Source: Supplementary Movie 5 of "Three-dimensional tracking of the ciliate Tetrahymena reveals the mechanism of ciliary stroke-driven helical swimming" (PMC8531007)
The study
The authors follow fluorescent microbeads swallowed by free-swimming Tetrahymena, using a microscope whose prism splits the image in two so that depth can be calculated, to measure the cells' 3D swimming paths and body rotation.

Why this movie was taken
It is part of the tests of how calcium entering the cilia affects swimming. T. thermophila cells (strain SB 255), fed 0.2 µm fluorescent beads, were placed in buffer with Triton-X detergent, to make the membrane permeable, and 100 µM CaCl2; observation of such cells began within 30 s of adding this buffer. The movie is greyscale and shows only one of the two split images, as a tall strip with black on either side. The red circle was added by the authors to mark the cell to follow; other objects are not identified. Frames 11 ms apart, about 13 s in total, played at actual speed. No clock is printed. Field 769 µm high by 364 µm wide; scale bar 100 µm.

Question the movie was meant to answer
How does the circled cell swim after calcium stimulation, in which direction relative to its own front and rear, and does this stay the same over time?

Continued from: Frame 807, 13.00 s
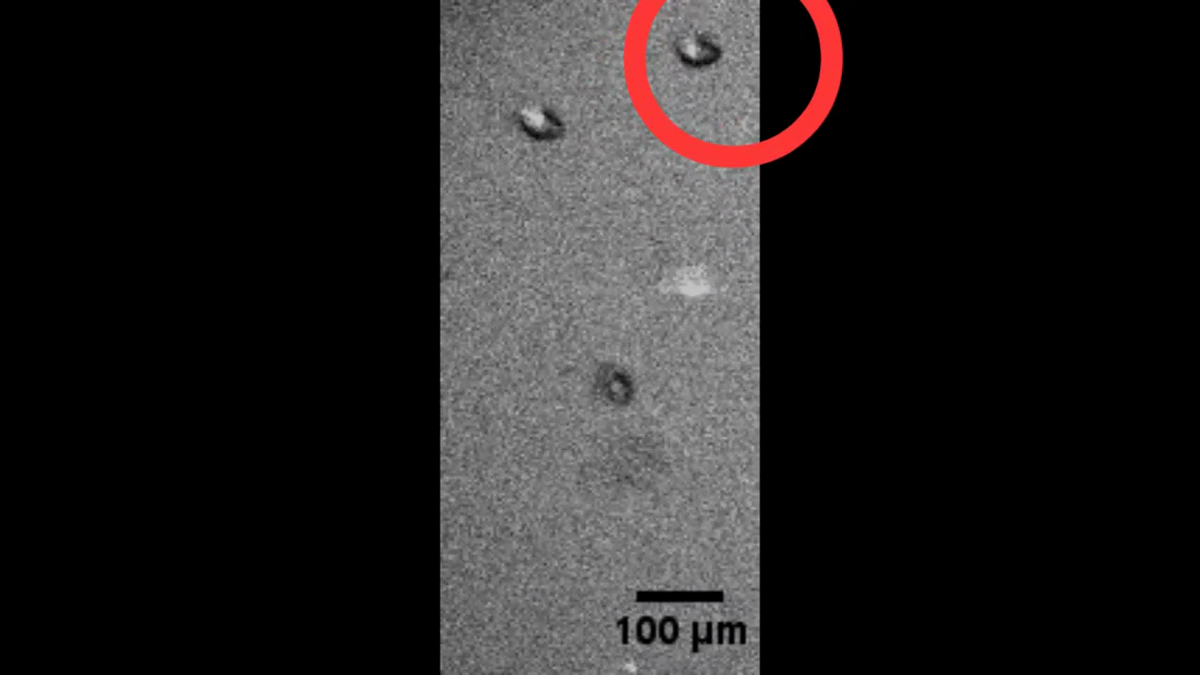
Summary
Tetrahymena swims by hundreds of cilia whose slightly oblique power strokes both propel and rotate the body. From other work, calcium entering the cilia redirects those strokes toward the front, and Triton should let external calcium reach the axonemes; in detergent-treated Paramecium more than about 1 µM is enough (PMC8208649), far below the 100 µM here. In this movie the circled cell's cilia kept turning it throughout, while its travel changed direction three times. Until about 1.4 s it backed up slowly, bright end first, by some 40 µm at about 30 µm/s, with one turn per 0.5 s. From about 1.5 to 5.9 s it went dark end first, slowly at first and then along a curved, helix-like path, often at 100–140 µm/s, for about 275 µm net. From about 6.1 to 7.6 s it backed up again, by some 35 µm at about 25 µm/s, turning every 0.6–0.65 s. After a moment of turning on the spot it swam dark end first to 13 s, for about 375 µm, with turns slowing to about 1.1 s. Torque therefore persisted while net propulsion reversed.

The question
The swimming did not stay the same: the cell went backward, forward, backward and forward again. The backward spells were slow, short and quickly turning; the forward ones were two to three times faster on average, longer and, once established, more slowly turning. The direction of travel relative to the two ends is clear, because both ends shift alike between matching poses. Which end is the front is inferred. The dark end is the tapered one, as the front of Tetrahymena is; in the paper's film of a bead-fed cell without a stated stimulus the bright end trails; and in its film labelled as backward then forward swimming, the bright end leads first and trails later. No oral apparatus or ciliary beat is resolved here. Neighbours moving in other directions argue against flow as the cause of the backward drift.

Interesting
First, the sense of turning did not visibly change when travel reversed near 6.0 and 7.7 s: the long axis went through the same order of poses before, during and after. Turning one way while moving first one way and then the other makes helices of opposite hand, so the lengthwise part of the power stroke may flip while its sideways part stays. I am confident of the pose order there, less so at the first switch near 1.5 s, where the path may tilt through the focal plane. A single view cannot say which helix is right-handed; 3D bead tracking through a switch would. Intact Tetrahymena swim forward along right-handed helices (PMC12517402).

Second, the cell backed up twice in constant buffer and swam well late in the movie although the background mentions no added ATP. Incomplete permeabilisation, with calcium entering and being pumped out in rounds, could explain this; so could cilia held near the calcium threshold, where opposed groups nearly cancel, as proposed for Paramecium (PMC9946239). This is a guess. A ciliary calcium reporter, a membrane-impermeant dye and graded calcium with ATP would test it.

Third, neighbouring bodies, probably cells, behaved differently at the same time: some travelled above 150 µm/s while others whirled. The difference is clear; uneven detergent damage or different stages of one repeating response are both possible. Tracking many cells from the moment of Triton addition, with dye uptake scored per cell, would distinguish them.

